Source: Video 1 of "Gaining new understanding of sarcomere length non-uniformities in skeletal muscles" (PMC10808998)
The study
The authors isolate single myofibrils from rabbit psoas muscle, hold each at both ends (a glass needle with a motor at one end, a reinforced pair of nano-levers at the other), and take it through three isometric activation-deactivation cycles at 20°C. They measure each sarcomere from the centre of one A-band to the centre of the next, at nominal average lengths of 2.7, 3.2 or 3.6 µm.

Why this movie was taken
It is the example of activation, in which a relaxed myofibril is exposed to a high-calcium activating solution (pCa 4.0). Single panel, phase-contrast light microscopy, no fluorescent marker. The myofibril is the thin striated horizontal line between the two bright holders; dark bands are A-bands, light bands are I-bands. By design the total myofibril length is kept constant. Not stated: which holder is the needle, which cycle or length group is shown, the frame interval and the scale. No clock or scale bar is visible in the first and last frames.

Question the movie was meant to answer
What, if anything, happens to the lengths of the individual sarcomeres along a myofibril when it is activated?

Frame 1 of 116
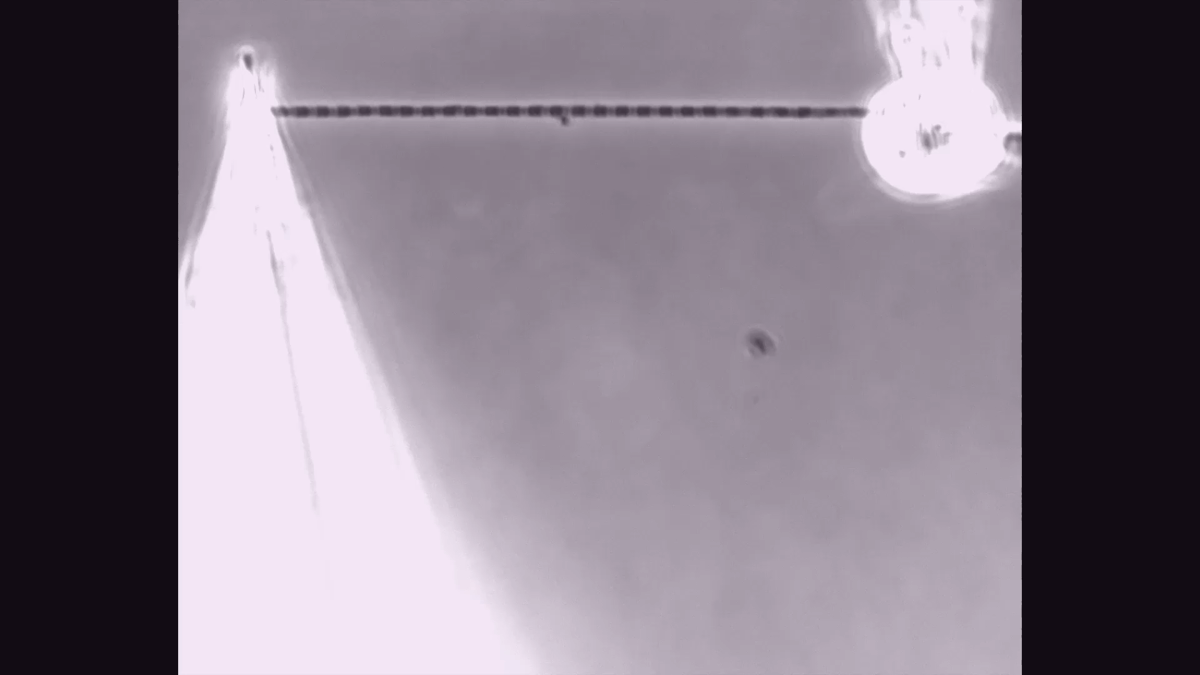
A single psoas myofibril, a chain of roughly two dozen or more sarcomeres in series, is stretched between two holders and appears to be at rest. In each sarcomere, myosin thick filaments form the dense A-band, which looks dark in phase contrast. The paler I-band contains the actin not overlapped by myosin, anchored at Z-discs, and titin runs from Z-disc to the middle of the A-band as a spring. In skeletal muscle generally, calcium binds troponin C, tropomyosin shifts off the myosin sites on actin, and heads cycle using ATP, pulling the thin filaments inward.

Because the total length is fixed, any sarcomere that shortens must stretch others, apart from slight give in the holders or attachments. All carry the same force in series, so small differences in filament overlap, active strength or titin stiffness could decide which yield. The nominal lengths studied probably lie beyond optimal overlap, where longer sarcomeres should be weaker unless titin compensates.

Here the myofibril is straight, with fairly evenly spaced A-bands and clear I-bands along most of it, as expected of relaxed, passively extended sarcomeres. Banding is less distinct beside the rounded holder, perhaps from attachment or focus. One frame cannot show force or calcium, so this is the baseline for comparison.

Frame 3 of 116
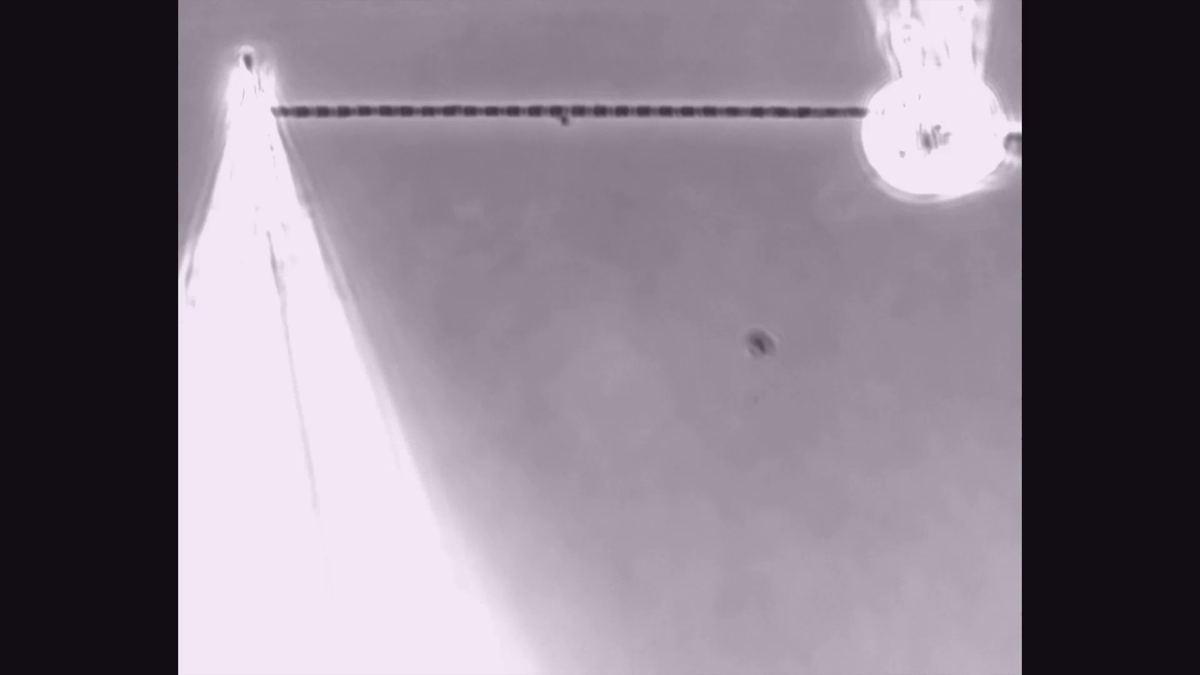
The myofibril is still at rest: its A-bands hold their positions and no sarcomere visibly shortens or lengthens over these three frames. The holders also stay put, so there is no sign of a force rise pulling on the attachments. Thin filaments are probably still blocked by tropomyosin, with titin carrying most of the passive tension. Calcium may not yet have arrived, although a rise in force with almost no filament sliding would look much the same.

The steady banding does refine the baseline. The sarcomeres are not perfectly uniform even before any visible response: A-bands toward the rounded holder appear slightly farther apart and less crisp than those mid-chain, and this pattern persists. In a passive chain under one shared tension, such differences could reflect local titin compliance or strain near the attachment, though poorer focus there makes the spacing less certain. Any later redistribution should be judged against this slightly uneven start.

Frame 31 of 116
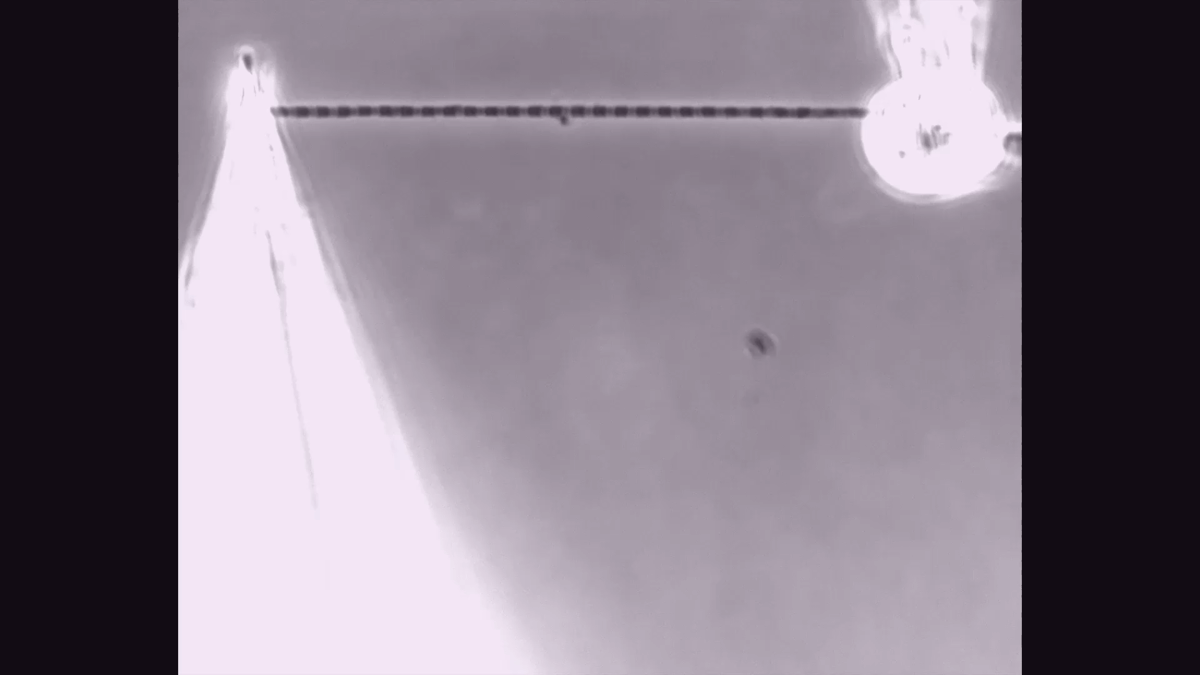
The sarcomeres remain close to mechanical balance. A-bands keep their order and the small fleck attached mid-chain stays almost in place. The only change is a drift at the limit of detection: A-bands from the fleck toward the rounded holder sit about 2% of one sarcomere length nearer the pointed holder than at the start, while a particle stuck nearby has not moved. Both attachments hold, so no slack or pull at the ends is hiding a larger length change.

The chain is therefore most likely still relaxed or only at the threshold of activation, with tropomyosin blocking most myosin binding and titin balancing the passive load. Near stillness alone does not prove low calcium, since evenly matched sarcomeres held at fixed length could raise force with little sliding.

The uneven baseline is unchanged: sarcomeres in the last stretch toward the rounded holder are about a tenth longer than those elsewhere. If all lie beyond optimal overlap, these would be the weaker ones when activation begins.

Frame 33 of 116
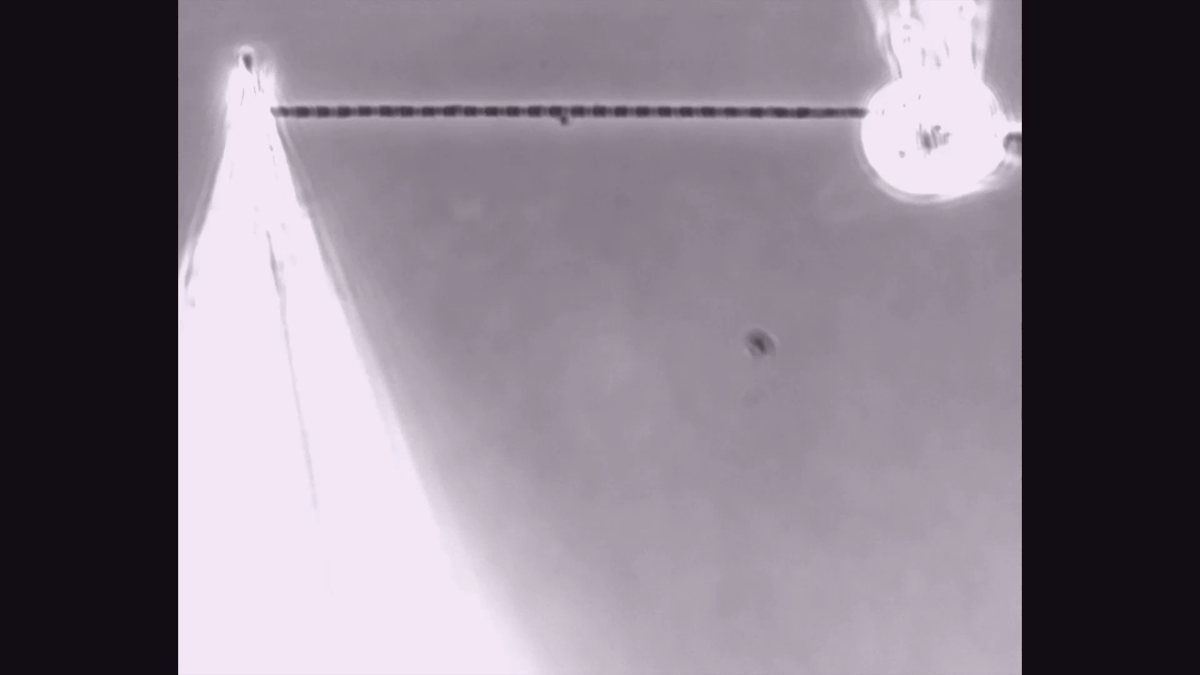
The first trace of redistribution is probably beginning. A-bands between the fleck and the rounded holder now lie about 3-4% of one sarcomere length nearer the pointed holder than at the start. Those near the pointed holder have moved barely, and if anything the other way. The step since the previous frame shown is tiny, and by eye the bands keep their order, the fibril stays straight and both attachments are steady.

Opposite drifts in the two halves mean that some mid-chain sarcomeres shorten slightly while the ends give a little, which a passive chain at fixed length should not do unprompted. The likely cause is calcium starting to act on troponin, with few cross-bridges yet attached and titin still carrying much of the tension. Without a force trace or a visible solution change, the moment of calcium arrival stays uncertain. No sarcomere is giving way abruptly.

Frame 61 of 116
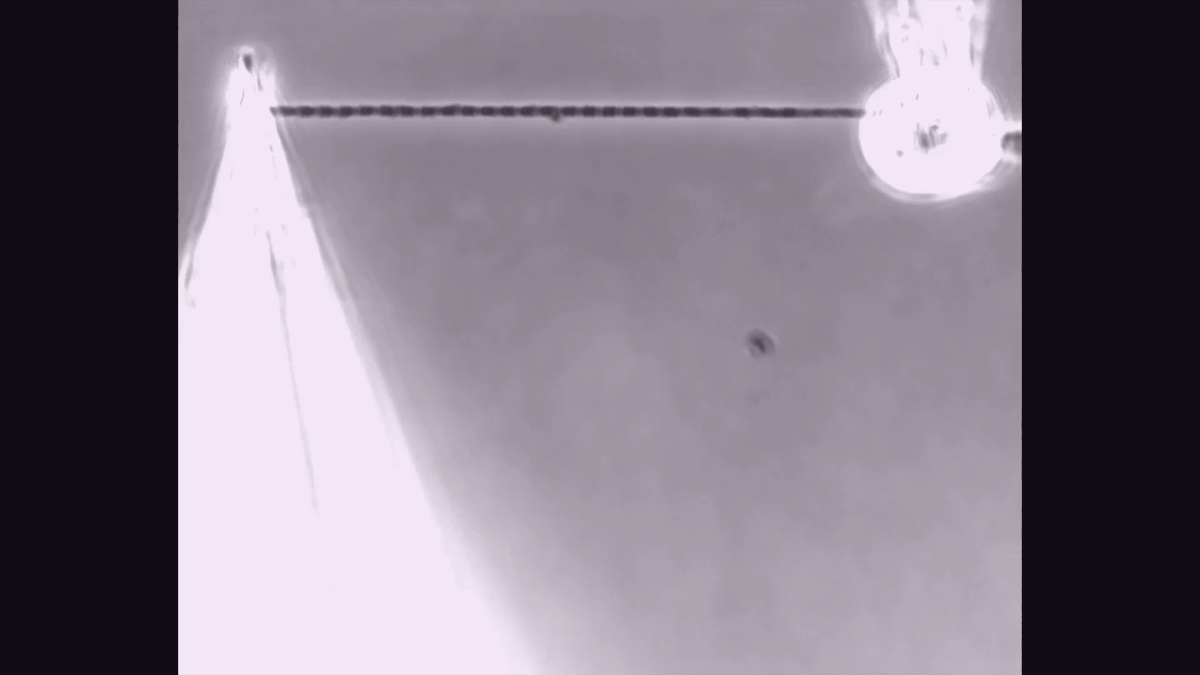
The myofibril is now activating, and its sarcomeres no longer behave alike. The faint drift already under way becomes clear by about frame 40 and keeps speeding up to around frame 56. Most of the chain, from just inside the pointed holder to well past the fleck, has shortened by about 5%, with narrower I-bands. Both ends pay for it. Beside the rounded holder the fibril lengthens by about a fifth, becoming thinner with fainter A-bands, and at the pointed holder the outermost A-band slides out from the holder's edge, so a terminal sarcomere or its attachment also yields there.

Calcium has probably reached troponin, letting myosin heads pull thin filaments inward. The rounded holder moves toward the pointed one by about 0.4% of the chain's length, consistent with rising force bending a compliant holder. That give is small, so stretched sarcomeres must supply most of the length. Those near the rounded holder were among the longest at rest, so they are probably weaker through less filament overlap, with titin taking more load as they yield.

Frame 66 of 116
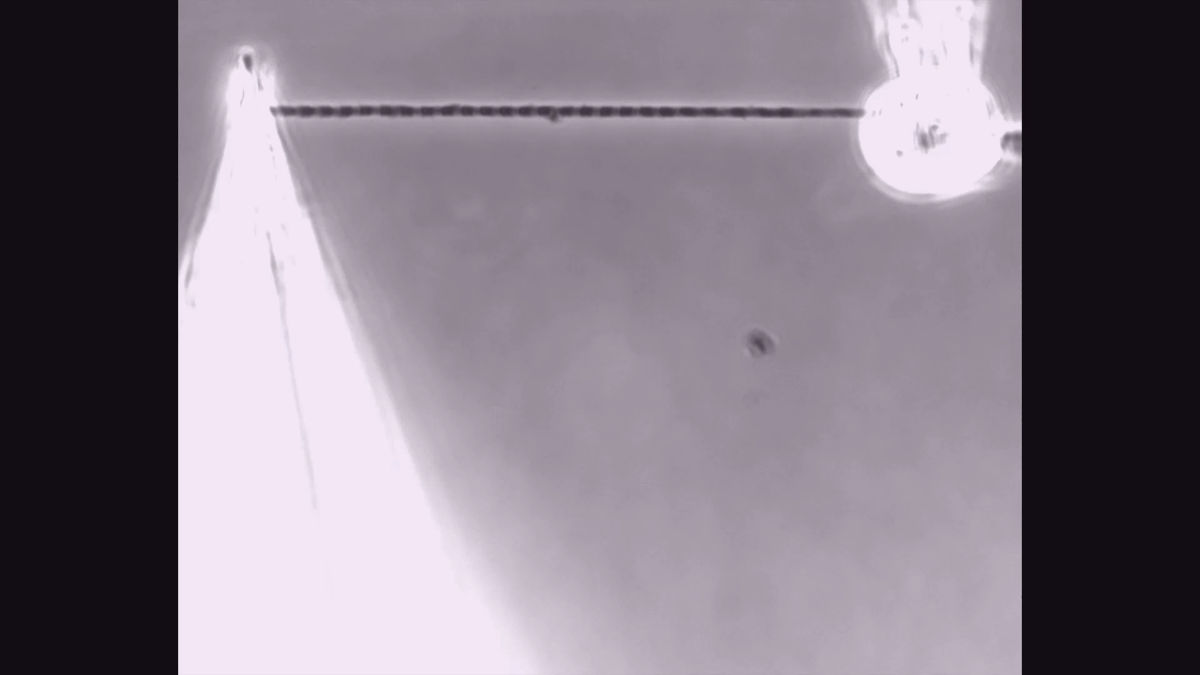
The active sarcomeres are trading length at close to their fastest rate so far, even though the change over five frames looks small. The long middle of the chain shortens by about another 1% and carries the fleck toward the pointed holder, while the thin segment beside the rounded holder lengthens by about another 4%. The rounded holder gives only slightly, so the exchange occurs almost entirely within the chain.

The sarcomeres beside the rounded holder remain thin and faintly banded, while the A-bands bordering them are dark and partly blurred together. The difference is therefore sustained as well as local. The stretched sarcomeres have not visibly run away: their remaining cross-bridges resist lengthening, and extended titin probably adds passive force. A force mismatch must persist for sliding to continue, so the chain is not yet in balance. The frames cannot separate titin's share from that of cross-bridges.

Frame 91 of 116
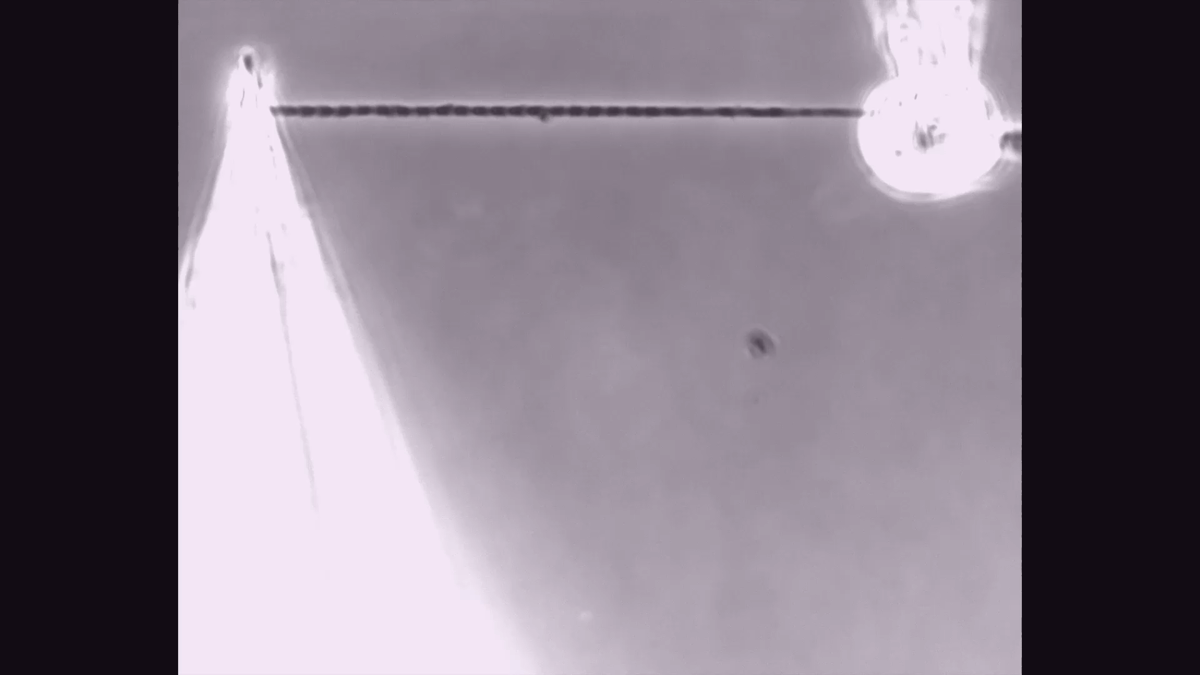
The activated sarcomeres are still trading length: those through most of the chain shorten slowly while the weak group beside the rounded holder lengthens. The mid-chain fleck creeps steadily toward the pointed holder, shortening that half by roughly another 3%, and the sarcomeres just past the fleck shorten by a similar or slightly greater share. The end segment beside the rounded holder grows by about a tenth and takes most of the stretch. It is not alone: a few sarcomeres inward, beyond a dark, blurred pair of A-bands, one sarcomere has opened a wide pale gap and is now about a sixth longer than at rest. Both holders move very little, so the stretch must come from within the chain.

Yielding therefore occurs at more than one place, separated by sarcomeres that hold their length. The stretch is gradual, with no sudden pop, and the pace has eased from its earlier peak. Cross-bridges probably resist lengthening strongly, so a force mismatch yields only slow movement. Less overlap should weaken the long sarcomeres further, while rising titin tension could offset that loss. The movie shows the lengths diverging, but not which of these sets the pace.

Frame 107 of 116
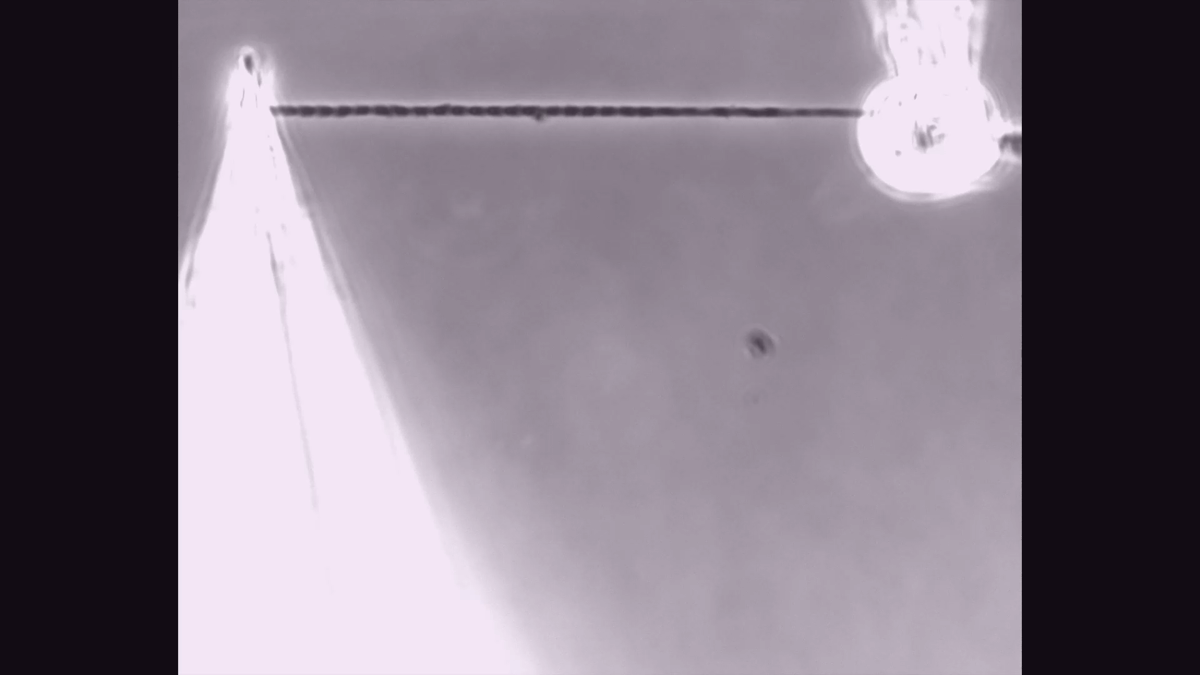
The active sarcomeres have still not reached a stable set of lengths: most of the chain keeps shortening, and the group beside the rounded holder keeps paying for it. The mid-chain fleck moves a little farther toward the pointed holder, shortening that half by roughly another 2%, while the thin end segment lengthens by about 5%. The lone stretched sarcomere farther inward also widens a little more. The holders barely move, so the exchange remains inside the chain.

The creep is slower than in the previous interval, by perhaps a fifth per frame. Falling overlap alone would tend to make the weak sarcomeres yield faster and faster, so this gentle slowing suggests that something restrains them, probably the high resistance of attached cross-bridges to stretch plus rising titin tension. Neither is measured here. The fibril stays intact and shows no sign of relaxing, so sustained activation is holding total length nearly fixed while individual lengths keep diverging.

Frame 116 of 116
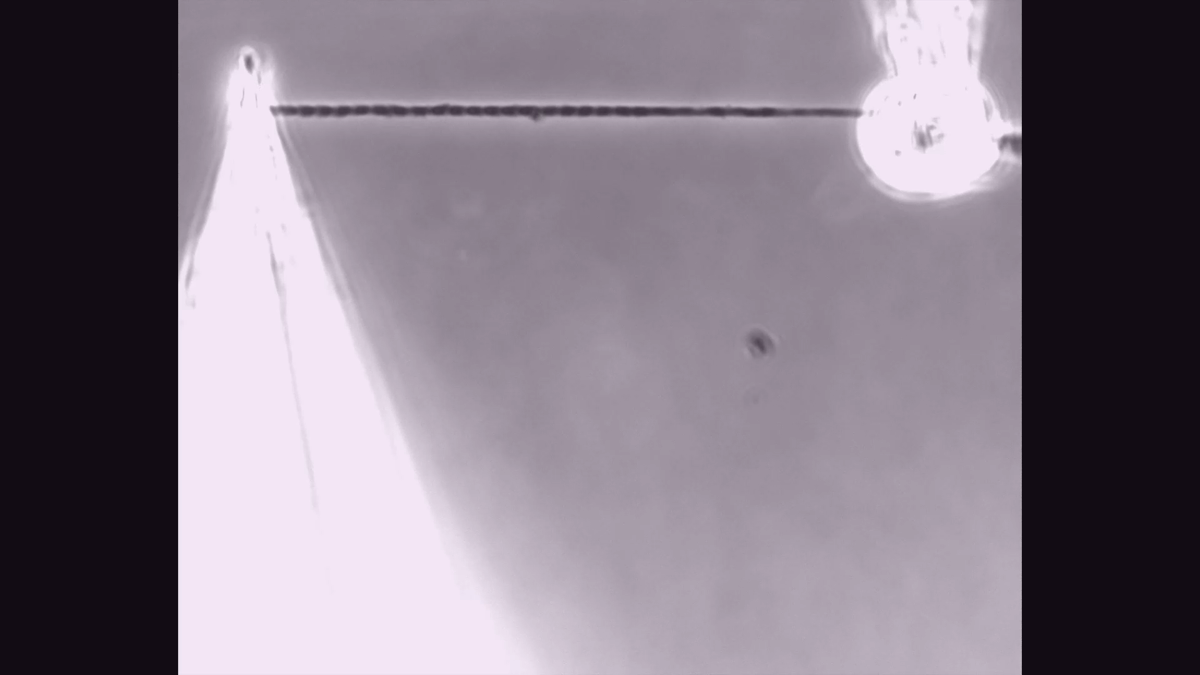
The active sarcomeres end the movie still redistributing length, with no clear plateau. The mid-chain fleck moves slightly farther toward the pointed holder, shortening that half by roughly another 1%, and the thin segment beside the rounded holder lengthens by about another 3%. The holders barely move, so the weak sarcomeres supply most of the length. The pace is much as before, and no sarcomere suddenly gives way.

In this myofibril, then, isometric activation holds the chain's total length nearly fixed but not the lengths of its sarcomeres. Most have shortened by about 10-20%. The few that lengthened lie chiefly beside the rounded holder, with at least one more farther inward now about a quarter longer than at rest, and a smaller give at the pointed attachment. Cross-bridges resisting stretch, together with titin, probably keep that yielding slow while the fibril stays intact. Several of the stretched sarcomeres were among the longest at rest, which favours low overlap as a cause of weakness, but fewer working heads or damage near the attachment cannot be ruled out, nor can the images show where the lengths would eventually settle.

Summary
The myofibril is a chain of roughly 27 sarcomeres held at nearly fixed length. Calcium lets myosin heads pull on actin, while titin adds passive tension; every sarcomere must carry the same force, so stronger ones shorten by stretching weaker ones. No clock is visible, so times are frames.

To about frame 30 the A-bands and mid-chain fleck are almost still, as expected of relaxed sarcomeres. Redistribution starts gradually around frames 30-40, is fastest near frames 56-66, then slows but never stops by frame 116. The rounded holder gives slightly throughout, consistent with rising force.

By the end, the half toward the pointed holder has shortened by roughly 10%, and sarcomeres just past the fleck by slightly more. The chain as a whole has shortened by less than 1%. The thin, pale segment beside the rounded holder has lengthened by nearly half and supplies most of the difference. At least one sarcomere farther inward, about a quarter longer, and a smaller give at the pointed attachment supply much of the rest. Cross-bridges and titin probably slow the yielding.

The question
The movie answers this largely: activation makes sarcomere lengths diverge although total length barely changes. Most sarcomeres shorten by 10-20% and a few lengthen, so the spread of measurable lengths roughly doubles or more, from about 8% of the mean at rest to about 20%. Frames 1 and 31 give the near-steady baseline; frames 61, 91 and 116 show the divergence, still progressing at the end. Other myofibril studies also report greater length dispersion on activation [PMC5725405].

Lengths are uncertain where A-bands fade or merge, especially in the stretched end and the dark region beside it. One activation cannot show whether the pattern repeats or depends on starting length. Nor can it show reversal on deactivation: the companion clip looks like this one played backwards, with a drifting particle retracing its path, so it is not independent evidence and the direction of time here rests on the clip's label. Force and the cause of weakness are not shown.

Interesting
First, sarcomeres that were longest at rest tend to be those that lengthen, and most that were shorter shorten. This fits instability beyond optimal overlap, where longer sarcomeres are weaker. The trend is moderately certain, its cause is not: most of the long ones lie near one attachment and could be damaged by mounting. Reversing which end is glued to which holder, or starting at shorter lengths, would test this.

Second, the exchange speeds up, peaks and then slows by about 40% instead of running away. In a muscle model, the force-velocity relation delays but does not prevent such divergence, whereas titin binding to actin can prevent it [PMC5638554]; the continued creep looks more like delay. I am fairly sure of the slowing and unsure of its cause. Simultaneous force recording, with and without a myosin inhibitor, could separate cross-bridge and titin resistance.

Third, the fleck ends closer to the fibril's axis than it began. The myofibril may twist as it activates, or the fleck may simply be pulled in or shift on its surface. I have low confidence. Several surface beads tracked in three dimensions would distinguish these.

